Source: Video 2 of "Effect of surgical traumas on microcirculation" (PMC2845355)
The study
In 10 patients having lower-leg fasciocutaneous flaps raised for distal leg and foot defects, the authors mounted a thin, still-perfused extension of the deep fascia on a glass slide, watched its microcirculation live under a microscope, and tested three surgical traumas: diathermy, crushing with microforceps, and clamping the flap pedicle.

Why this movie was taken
It belongs to the diathermy part. A microneedle on a needle holder was brought to a vessel under view, and the diathermy probe was touched to the holder to pass current (stated setting 25-100 watts). The view is living human deep fascia, single panel, 10x lens, stated magnification x160. No stain or fluorescent marker is described. The only printed label is the author's name; there is no clock or scale bar, and frame timing is not given. The frames do not mark when or where current was applied, so it is unsure whether the application itself is in view. Many frames are duplicates.

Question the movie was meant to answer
What is the state of the vessels and of blood flow across the field when diathermy is used on the fascia?

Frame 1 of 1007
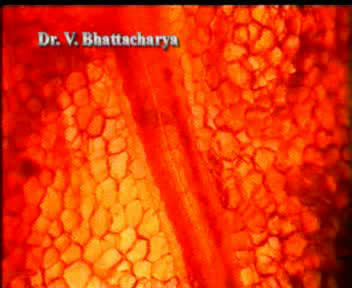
A strip of living human deep fascia is still fed by its flap pedicle, and its fat and vessels are seen by natural contrast: haemoglobin absorbs the transmitted light, while the lipid-filled adipocytes let it through. The adipocytes pack into polygonal mosaics on both sides of a vascular bundle. Within the bundle, two darker blood-filled bands run in parallel with a paler strip between them, probably an arteriole and its companion venule, although one still frame cannot say which is which. In adipose tissue generally, such vessels feed capillaries that run in the narrow clefts between fat cells; the thin dark outlines here fit that arrangement, but cell borders alone would look similar.

Normally the pedicle's arterial pressure drives red cells through this network, and smooth muscle sets vessel calibre. Diathermy current delivered through the needle could heat the wall and blood, causing spasm, coagulation or endothelial injury that favours thrombus, possibly beyond the contact point.

At this moment the main vessels hold blood along their visible length, with no obvious break or focal constriction, and the adipocytes keep their outlines. Filling does not prove flow. The dark margin beyond the fat may be thicker tissue, pooled blood or poor illumination, and no needle is evident, so I cannot call this state before or after injury.

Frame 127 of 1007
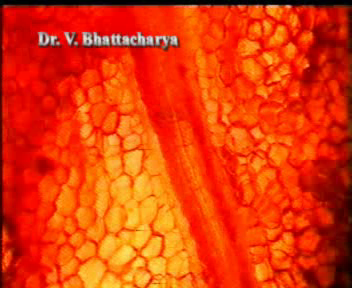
The fat-facing vessel is carrying blood: small bulges and indentations of its red-cell column, and pale and dense streaks inside it, travel together in one direction, from the tip of the fat lobule toward its broad part. They pass fixed adipocytes at roughly six fat-cell diameters per 100 frames. Single red cells are not resolved, but streaks that keep their form while moving relative to the fat are what a slowly advancing, unevenly packed column of red cells and plasma would give. A wave of wall contraction would have to reproduce the same pace at the margin and inside the column, which is less likely. In other work red cells stack into aggregates at low shear [PMC6842957]; clumps of that kind could make the column uneven here.

The companion band shows no travelling texture. It absorbs so strongly and evenly that its blood could be fast, slow or still.

The fascia slides back and forth by up to about one and a half fat-cell diameters, carrying bundle and fat as one sheet, so that motion comes from limb, flap or slide. Neither band shows lasting narrowing, and adipocytes keep their shapes, so arteriolar spasm or heat shrinkage strong enough to stop this vessel is not evident.

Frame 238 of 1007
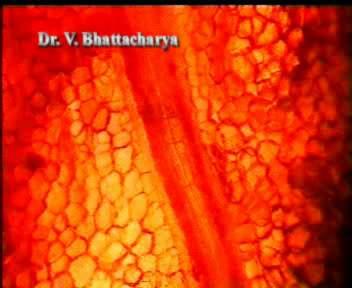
The fat-facing vessel keeps streaming in the same direction, slightly faster, at about seven fat-cell diameters per 100 frames. One shallow scalloping of its margin after another passes along the edge, with matching paler and denser stretches inside the column, while the adipocytes beside it stay put. Successive irregularities at one common pace fit blood being carried along better than a single contraction wave. The vessel is therefore open along this stretch, although a column this uneven suggests slow, low-shear flow.

The companion band again shows no travelling texture. Its blood is too dense and uniform here to separate stasis from flow.

The darker patch on the bundle behaves differently from the stream: it keeps its place relative to the neighbouring fat cells while blood passes it. It could be a small vessel crossing over, thicker overlying tissue or material fixed to the wall, but it does not block the vessel. It was already present at the start of the interval. Fine lines crossing the paler strip also stay with the tissue and are probably connective-tissue fibres or small crossing vessels.

The fascia drifts by less than one fat-cell diameter, and the dark area bordering the fat moves with its adipocytes.

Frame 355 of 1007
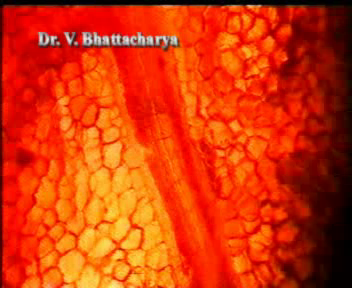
The fat-facing vessel's stream now carries its most conspicuous irregularity. A pale notch enters beside the tip of the fat lobule late in the interval, moves along the fat-facing margin, passes the fixed darker patch and ends just beyond it, biting at its deepest about a third of the way into the blood column. It travels in the same direction as the smaller scallops before it and at about their pace, near seven fat-cell diameters per 100 frames. It is therefore probably part of the moving column rather than a new, isolated event.

The notch marks a boundary. Ahead of it the column is slimmer and paler, and behind it the column is fuller, as if a plasma-rich stretch were being followed by more densely packed red cells. A pale platelet or leukocyte clump riding at the edge is also possible. Local smooth-muscle spasm fits poorly, because the indentation does not keep its place relative to the adipocytes, which hold their shapes and spacing.

The companion band stays filled without a matching notch. Diathermy could in principle alter red-cell packing or shed clumps, but no current application is visible, so no cause can be assigned.

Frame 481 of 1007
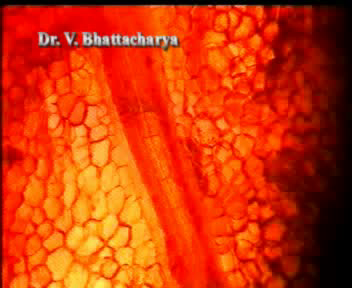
The fat-facing vessel keeps streaming but more slowly, at about five fat-cell diameters per 100 frames. The pale bite soon flattens out, and the boundary it marked, slimmer column ahead and fuller column behind, continues along the edge toward the broad part of the lobule and passes out of view. More paler and denser stretches follow at the same pace, so the notch was one irregularity in a continuing stream, not a single passage. This argues against a fixed coagulated stricture or an occluding thrombus here.

Through this interval the column is on the whole paler than before, which suggests fewer red cells per length of vessel. Slower and more dilute blood could mean less driving pressure, or plasma being skimmed off differently upstream. The frames cannot decide, and without frame timing I cannot give a speed per second.

The darker patch stays fixed beside its neighbouring fat cells while blood moves past, which supports a crossing structure or stationary material. The companion band remains filled, with no movement resolved, and adipocytes keep their shapes as the fascia drifts. Neither vessel shows lasting occlusion or heat shrinkage, though subtler endothelial injury remains possible.

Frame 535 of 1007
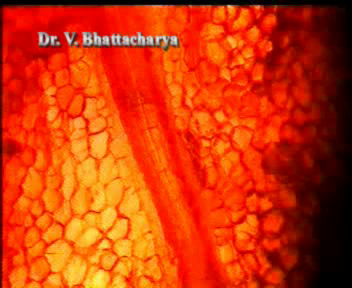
The fat-facing vessel goes on carrying blood after the conspicuous notch has gone. Shallow scallops and fine streaks still travel from the tip of the lobule toward its broad part, now at about six fat-cell diameters per 100 frames, a little faster than before. The column is also recovering some density. The slower spell was therefore not the start of an arrest, and the change of pace could reflect small shifts in driving pressure or resistance; nothing here shows which.

The irregularities are shallow and unevenly spaced, and they travel rather than pulse in place, so they do not look like regular vasomotion. Neither the notch nor the stretches behind it leave residue or a narrowing.

The bundle and adipocytes shift together only slightly. The darker patch on the bundle holds its place but looks fainter at the end. That could be material thinning out, but a slight change in focus or compression would do the same, so I would not call it clearance.

The companion band stays filled, with no movement resolved. The adipocytes show no visible heat shrinkage or rupture.

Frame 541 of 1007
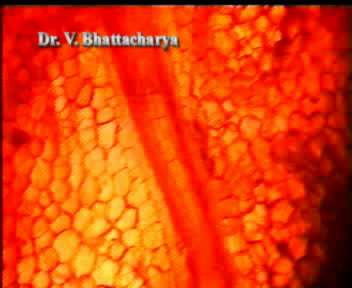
The fat at the edge of the field proves to be an ordinary, intact adipocyte mosaic. Over a few frames the dark margin brightens, and rounded cells appear where little could be seen before, continuous with their neighbours and not visibly displaced relative to them. Such rapid brightening, with no visible front of blood leaving, suggests that more light is getting through, perhaps because a shadow moved off or the tissue tilted. Blood draining from this fat is less likely.

This corrects my earlier view that the large dark margin probably belonged to the tissue: much of it was poor illumination. A small dark patch beside the upper fat lobule persists and shifts with its cells, so that part may still be thicker tissue or blood.

Both vessel bands stay filled with no clear change in calibre as the fascia slides by about half a fat-cell diameter. The darker patch and fine lines on the bundle soften along with everything else, so blur rather than clot clearance explains their fading. These few frames are too short to judge flow by themselves, but the streaks in the fat-facing column are consistent with the stream continuing through the jolt.

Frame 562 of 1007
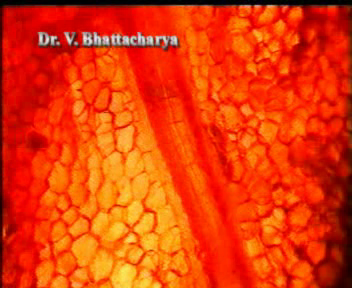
The fat-facing vessel still carries blood, at about five fat-cell diameters per 100 frames and in the same direction, but its stream has become more even. The scallops are shallower and the streaks fainter than in the stretch that held the notch, as expected if the red cells are more uniformly packed. Over so short a stretch the pace is only approximate. Both bands stay continuous and smooth-edged, and the companion band again shows no resolvable movement.

The fascia slides back and forth and then further to one side, carrying vessels, fat cells and their clefts together. That is bulk movement, not spasm or vasomotion, and no deep notch enters either band.

The darker patch and the fine lines of the paler strip reappear where they were, so neither had been cleared. Some lines run lengthwise, as connective-tissue fibres or very small vessels would. A dark, thread-like structure beside the companion band keeps its place among the fat cells, probably a small side vessel or fibre bundle.

The remaining dark margin shifts with its adipocytes, so my last note overcorrected: some of it may be thicker tissue or blood rather than poor illumination. Nothing here shows heat shrinkage or fat-cell rupture.

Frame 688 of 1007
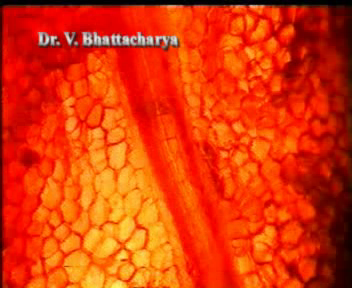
The fat-facing vessel stays open but its stream slows. Faint scallops and streaks still travel toward the broad part of the lobule, falling from about six to about four fat-cell diameters per 100 frames over the interval. At the same time the column fills out to a smoother margin and becomes darker than it was behind the notch. Slower and denser blood suggests red cells packing more closely as drive falls or resistance downstream rises; aggregation could do the same. A narrowing would slim the column, and no sustained spasm or coagulative closure is visible.

The fascia first slides lengthwise by more than one fat-cell diameter, partly returns, then drifts sideways. Adipocytes, clefts and the side thread beside the companion band keep their arrangement, which points to bulk movement. The companion band shows no resolvable movement of blood.

Late in the interval the paler strip stands out more clearly toward the upper end of the bundle, and the darker patch fades while nearby fat-cell borders stay fairly crisp. A small tilt or focus difference at the depth of the bundle is at least as likely as less overlying blood, so I would not call it emptying or clot clearance.

The dark border beyond the fat comes further into view as the fascia drifts, keeping its place beside the same adipocytes. Part of it may be thicker or blood-rich tissue, though this is not evidence of fresh bleeding.

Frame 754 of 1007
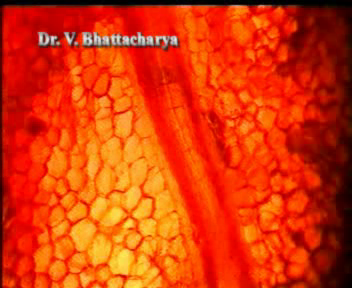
The fat-facing vessel carries its slowest stream so far. Faint irregularities still pass along its margin in the same direction, but their pace falls from about four to about three fat-cell diameters per 100 frames, roughly half the early rate. The column is also at its darkest and smoothest, as closely packed red cells would appear. This is slowing flow short of stasis: blood still advances, and no narrowing, coagulated plug or emptying appears in this stretch. Falling inflow pressure, rising resistance downstream or red-cell aggregation could each explain it, and so could diathermy elsewhere, but no current application is visible.

Early in the interval the fascia slides along the bundle and somewhat sideways, then moves only slightly. Vessels, side thread and fat cells travel together, as expected if the flap, limb or slide moves. The companion band stays filled, with no movement resolved.

The darker patch and the fine cross-line near it are distinct again, at the same place on the bundle. The earlier fading was therefore probably a focus or tilt effect, and a fixed crossing structure or tissue fold remains more likely.

The dark recess bordering the fat keeps its place among the same adipocytes, while poor edge lighting also dims neighbouring cells. It does not invade nearby clefts, so there is no sign of spreading haemorrhage.

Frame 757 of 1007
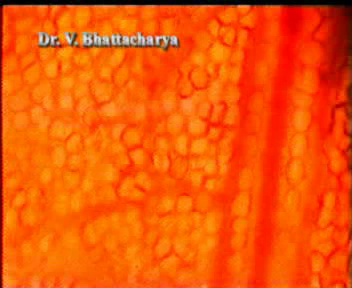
The movie cuts to a different stretch of fascia between two neighbouring frames, so the new vessel pattern is not a response of the vessels I have been following. Nothing shows how this site relates to the earlier one, or whether it comes before or after diathermy.

Here a continuous, strongly absorbing blood column runs between two fainter parallel bands, with single rows of adipocytes filling the gaps. This could be an arteriole flanked by two companion venules, a common arrangement in limb tissue, but absorption alone cannot identify them. Fainter tracts cross the fat toward the nearer flanking band, and one appears to join it, probably as a feeding or draining branch.

The main column shows no break or focal constriction. The flanking bands' paleness could mean less blood, smaller calibre or greater depth. The adipocytes look rounder and softer-edged than before, but a different site and focus explain that without heat swelling. Flow is unresolved.

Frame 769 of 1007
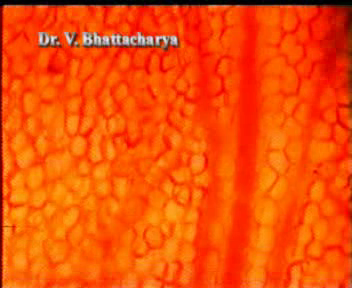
The same vessels are now seen further along their course, because the fascia slides lengthwise by a large part of the field. The fat tract that met the nearer flanking band is carried out of view, and a new stretch enters with the main column unbroken. The slide is quick enough to smear cell borders, then slows.

The main column stays filled with no obvious focal narrowing, so neither spasm nor coagulative closure shows in the added length. The flanking bands spread away from it here, with two or more rows of adipocytes between it and the farther band where there had been one. That is the anatomy of this stretch, not swelling.

Once movement slows, many fat cells are sharply polygonal, so their softer look earlier was probably focus or local variation. Absorbing clefts are more prominent in the incoming fat, perhaps from capillary blood or thicker tissue, but these cells were not seen before, so congestion cannot be inferred. The darkest corner stays put while tissue passes, so it is mainly shading. Flow remains unresolved.

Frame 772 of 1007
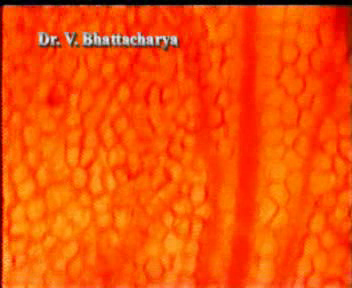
The vessels show no resolved response while the fascia slides again along the bundle, in the same direction as before and faster toward the end. The main column stays continuous, and a short new stretch of it enters without a break or abrupt narrowing. It looks marginally slimmer there, but the difference is too small to separate taper or mild constriction from blur. The flanking bands and the rows of adipocytes between them travel with it, so this is bulk movement, probably of the flap, limb or slide.

Adipocyte borders running across the slide fade while those along it persist. That is motion smear, not heat rupture of fat cells. A small absorbing spot in the fat beyond the nearer flanking band moves in step with its neighbours, so it is a fixed structure, perhaps a vessel turning through the depth of the tissue or a little extravasated blood.

The shaded corner lightens, yet a strongly absorbing tract remains along the farther flanking band, so blood or thicker tissue probably contributes there. Flow remains unresolved.

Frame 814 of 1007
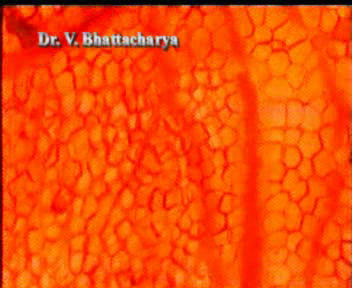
The main vessel shows its first fixed change in filling along its length. As the fascia slides, pauses and slides again, a stretch enters where the dense blood column ends in a rounded shoulder and continues as a paler, slimmer, slightly angled band. The shoulder keeps its place beside the same adipocytes, unlike the earlier travelling notch, and it was already there when it came into view, so I cannot say when it formed. A bend to greater depth or a branching point would explain it. Local spasm, or a clot with an underfilled segment beyond it, are also candidates if diathermy acted nearby.

An irregular, strongly absorbing patch with an oblique tract also arrives in the fat well away from the main vessel. It could be extravasated or coagulated blood, or thick tissue, and nothing shows it forming.

During the pause, adipocytes are sharply polygonal with intact borders. Short absorbing clefts reach the main column, perhaps capillaries. Flow remains unresolved.

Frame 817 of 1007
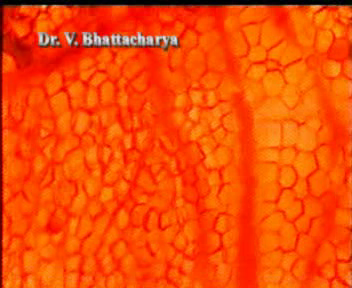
The main vessel keeps the same step in filling while the fascia slides a little further along the bundle, by less than one fat-cell diameter and at a nearly steady pace. The rounded shoulder travels with its neighbouring adipocytes and neither advances nor retreats, so no front of blood is refilling or emptying the vessel here. Beyond it, the slightly longer stretch now exposed remains a pale, slim, oblique band without regaining density. A long, uniform change fits a deeper course or branching better than a short ring of spasm, although clot with an underfilled segment beyond it remains possible.

The irregular absorbing patch in the distant fat also moves with its tissue and does not visibly spread. More of its oblique tract is exposed, running toward the nearer flanking band. This tract could be a crossing or tributary vessel, with the patch as overlapping vessels, extravasated blood or coagulum; nothing shows fresh bleeding. Incoming adipocytes have intact polygonal borders, so gross heat rupture is not evident. Flow remains unresolved.

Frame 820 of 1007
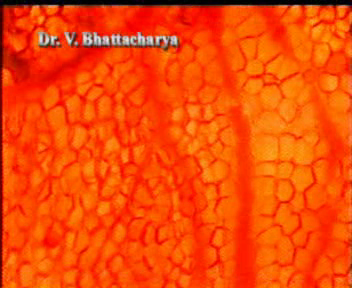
The main vessel keeps its step in filling, and nothing shows blood advancing into or retreating from the paler part. The rounded shoulder moves in step with the adipocytes beside it while the fascia slides a little further along the bundle, so it remains a fixed feature of the tissue. Beyond it, the slim band now traces up to the strongly absorbing tract that crosses the fat, although overlap in depth could mimic a junction. That modestly favours a branching point or a vessel dipping beneath fat over a short ring of spasm. A clot or coagulated segment remains possible, because nothing shows how the step formed.

The oblique tract has a clearer, continuous margin here, as a crossing or tributary vessel would. The darkest patch beside it travels with neighbouring fat without visibly spreading, so it could be old extravasated blood, coagulum or overlapping tissue, but not evident fresh bleeding. Adipocyte borders stay intact, and flow remains unresolved.

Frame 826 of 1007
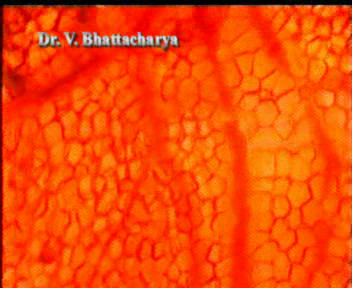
The main vessel holds its step in filling while the fascia slides a little further lengthwise and slightly sideways. The shoulder stays beside the same adipocytes, and a short pale gap separates it from the end of the slim band, so the step looks more like an interruption than a simple taper. Because the gap neither fills nor lengthens, no blood front is evident.

The farther flanking band also fades for a short stretch near a similar level, then resumes. Interruption of two neighbouring vessels could mean that both dip beneath a fat lobule, or that a zone of compression, spasm or coagulation crosses them. The intact, polygonal adipocytes around both gaps argue against gross heat destruction but not against vascular injury.

The oblique tract reveals more of its straight course, which supports a crossing or tributary vessel. The darkest patch beside it moves with the fat without visibly spreading, so there is no sign of fresh bleeding. Flow remains unresolved.

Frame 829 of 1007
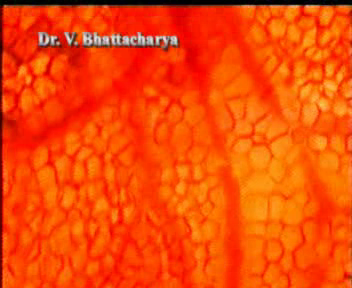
The vessels now reveal a convergence: as the fascia slides further lengthwise, the slim continuation of the main vessel, the farther flanking band and the oblique tract all run toward one broad, strongly absorbing zone. This fits a branching or collecting point, though overlap in depth could look the same, and without resolved red cells I cannot say whether it feeds or drains them.

The slim band becomes denser toward this zone, so my earlier picture of a uniformly pale, possibly underfilled segment needs correcting. Blood probably lies on both sides of the short gap at the shoulder. A dip beneath fat still fits, but so does focal spasm, compression or coagulation. The gaps in both vessels keep their place beside the same adipocytes, with no sign of refilling or spreading.

The darkest patches travel with the fat, and newly exposed adipocytes nearby have intact borders, so neither spreading haemorrhage nor gross heat rupture is evident. Flow remains unresolved.

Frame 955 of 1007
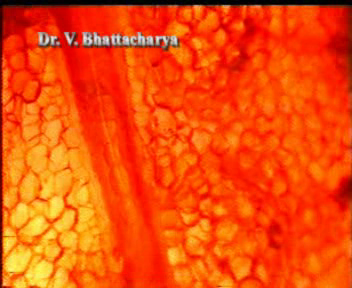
The converging vessels resolve into a paired bundle, and the bundle proves to be the one seen first. The main vessel's continuation and the farther flanking band come together but carry on as two roughly parallel blood-filled bands with a paler, finely lined strip between them. This corrects my single collecting zone: an arteriole and venule diverging from a shared bundle fits better, with the oblique tract a probable branch. By the end the same pair of more absorbing adipocytes, the same side thread and the same dark patch with its cross-line lie beside the bundle as before the cut, so the two clips show connected tissue.

This gives the earlier stream a direction in the tree. At the first site blood in the fat-facing vessel ran toward this split, from a shared bundle into diverging branches. If that band continues into them as it appears to, it was distributing blood, which favours an arteriole. A crossing in depth could mislead.

The fascia slides lengthwise and pauses more than once. In those pauses I could not resolve the stream, although they are short and the focus softer. The bundle stays continuous without obvious occlusion.

Several very dark, irregular patches in the fat move with their neighbours and do not spread. They could be extravasated blood, coagulum or thick tissue. The fat around some is hazier, from congestion, depth or focus; elsewhere adipocytes remain sharply polygonal.

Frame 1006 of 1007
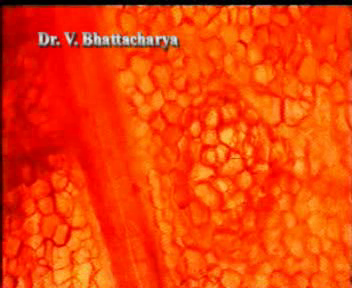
The bundle's vessels stay filled to the end of the movie, and the newly exposed stretch shows no occlusion or abrupt narrowing. The fascia slides lengthwise, shifts quickly sideways, then slides on. This brings in a broad, strongly absorbing zone that merges with the fat-facing edge of the bundle where a fat lobule ends. Probably a branch leaves or joins here, but overlapping thick tissue or extravasated blood could look similar. The zone travels with the lobule without advancing over its cells, and faint adipocyte outlines show within it, so it is not simply a solid pool of blood.

Here the paler strip grows indistinct, perhaps from overlying tissue or greater depth. Across the bundle, a cluster of bright adipocytes ringed by darker tissue is probably a small lobule with its septum and capillaries. Its borders are intact.

Diathermy closure is therefore not evident in this bundle, but its cause-and-effect test is missing. No application is seen, and since the cut the tissue has moved too much to show whether blood is still streaming as it was at the first site, so the filled vessels here could be flowing or stagnant. The earlier shoulder and gap remain unexplained.

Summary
Living fascia is perfused from its flap pedicle; blood-filled vessels absorb transmitted light between paler adipocytes. Through frames 1–754 a paired bundle stayed filled while the tissue slid as one sheet, and its fat-facing vessel carried blood throughout. Irregularities of its red-cell column travelled one way past fixed adipocytes at about six to seven fat-cell diameters per 100 frames, dipped to about five around 355–481, recovered, then fell to about three by 754. The notch near 300–365 was the boldest of many. The column was palest around 331–480 and darkest at the end. The companion vessel stayed dense and showed no resolvable movement.

At frame 757 the view cut to a main vessel with two flanking bands, then followed the tissue lengthwise. By 814–829 it had exposed a fixed shoulder, a short gap and a convergence with an oblique tract. By 939–955 the view reached the bundle of the first clip: the same adipocytes, dark patch and side thread match. The early stream ran toward the split into branches, which favours an arteriole. The dark recess beside the first clip's fat is largely absent here, so it was mainly poor lighting. The clips' order in time, and their relation to diathermy, remain unknown.

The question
The movie answers this partly. Most vessels in view contain blood, without widespread emptying, obvious rupture or heat-shrunken fat. Flow is directly supported in one vessel: slow, one-way and slowing by about half, but not arrested. If the file plays in real time at 25 frames per second and these fat cells are about 65–77 µm across, as in other human fat [PMC12309532], the early pace is roughly 0.1 mm per second. Elsewhere flow is unresolved, including the same bundle after the cut, where the views are brief. Exceptions to good filling are the shoulder and gap in the main vessel and the faded stretch of its neighbour (814–829), which could be spasm, coagulation or a deeper course. Two companion movies show an instrument entering the field, followed by dark debris, and in one of them torn tissue; nothing like that sequence is visible here. The movie cannot establish what diathermy caused.

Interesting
1. The fat-facing stream slowed while its column became denser. Falling inflow, rising downstream resistance or red-cell aggregation, which occurs at low shear [PMC6842957], would each fit. I am confident of the direction and the slowing, not of the cause. Timed recording with pedicle pressure, and the same vessel before and after current, would separate these.

2. The main vessel's shoulder and gap, near a faded stretch of its neighbour, could mark a shared dip beneath fat or a band of vascular injury. The fixed position is fairly certain; the cause is not. Depth-resolved angiography before and after current, a vasodilator test, then histology for clot would help.

3. Very dark, irregular patches in the fat near the oblique tract (about 814–955) could be extravasated blood, coagulum or thick tissue. They did not visibly spread, but my confidence in their identity is low. Spectral imaging of haemoglobin, a plasma tracer for leakage, and histology for red cells outside vessels and heat-denatured collagen would test this.

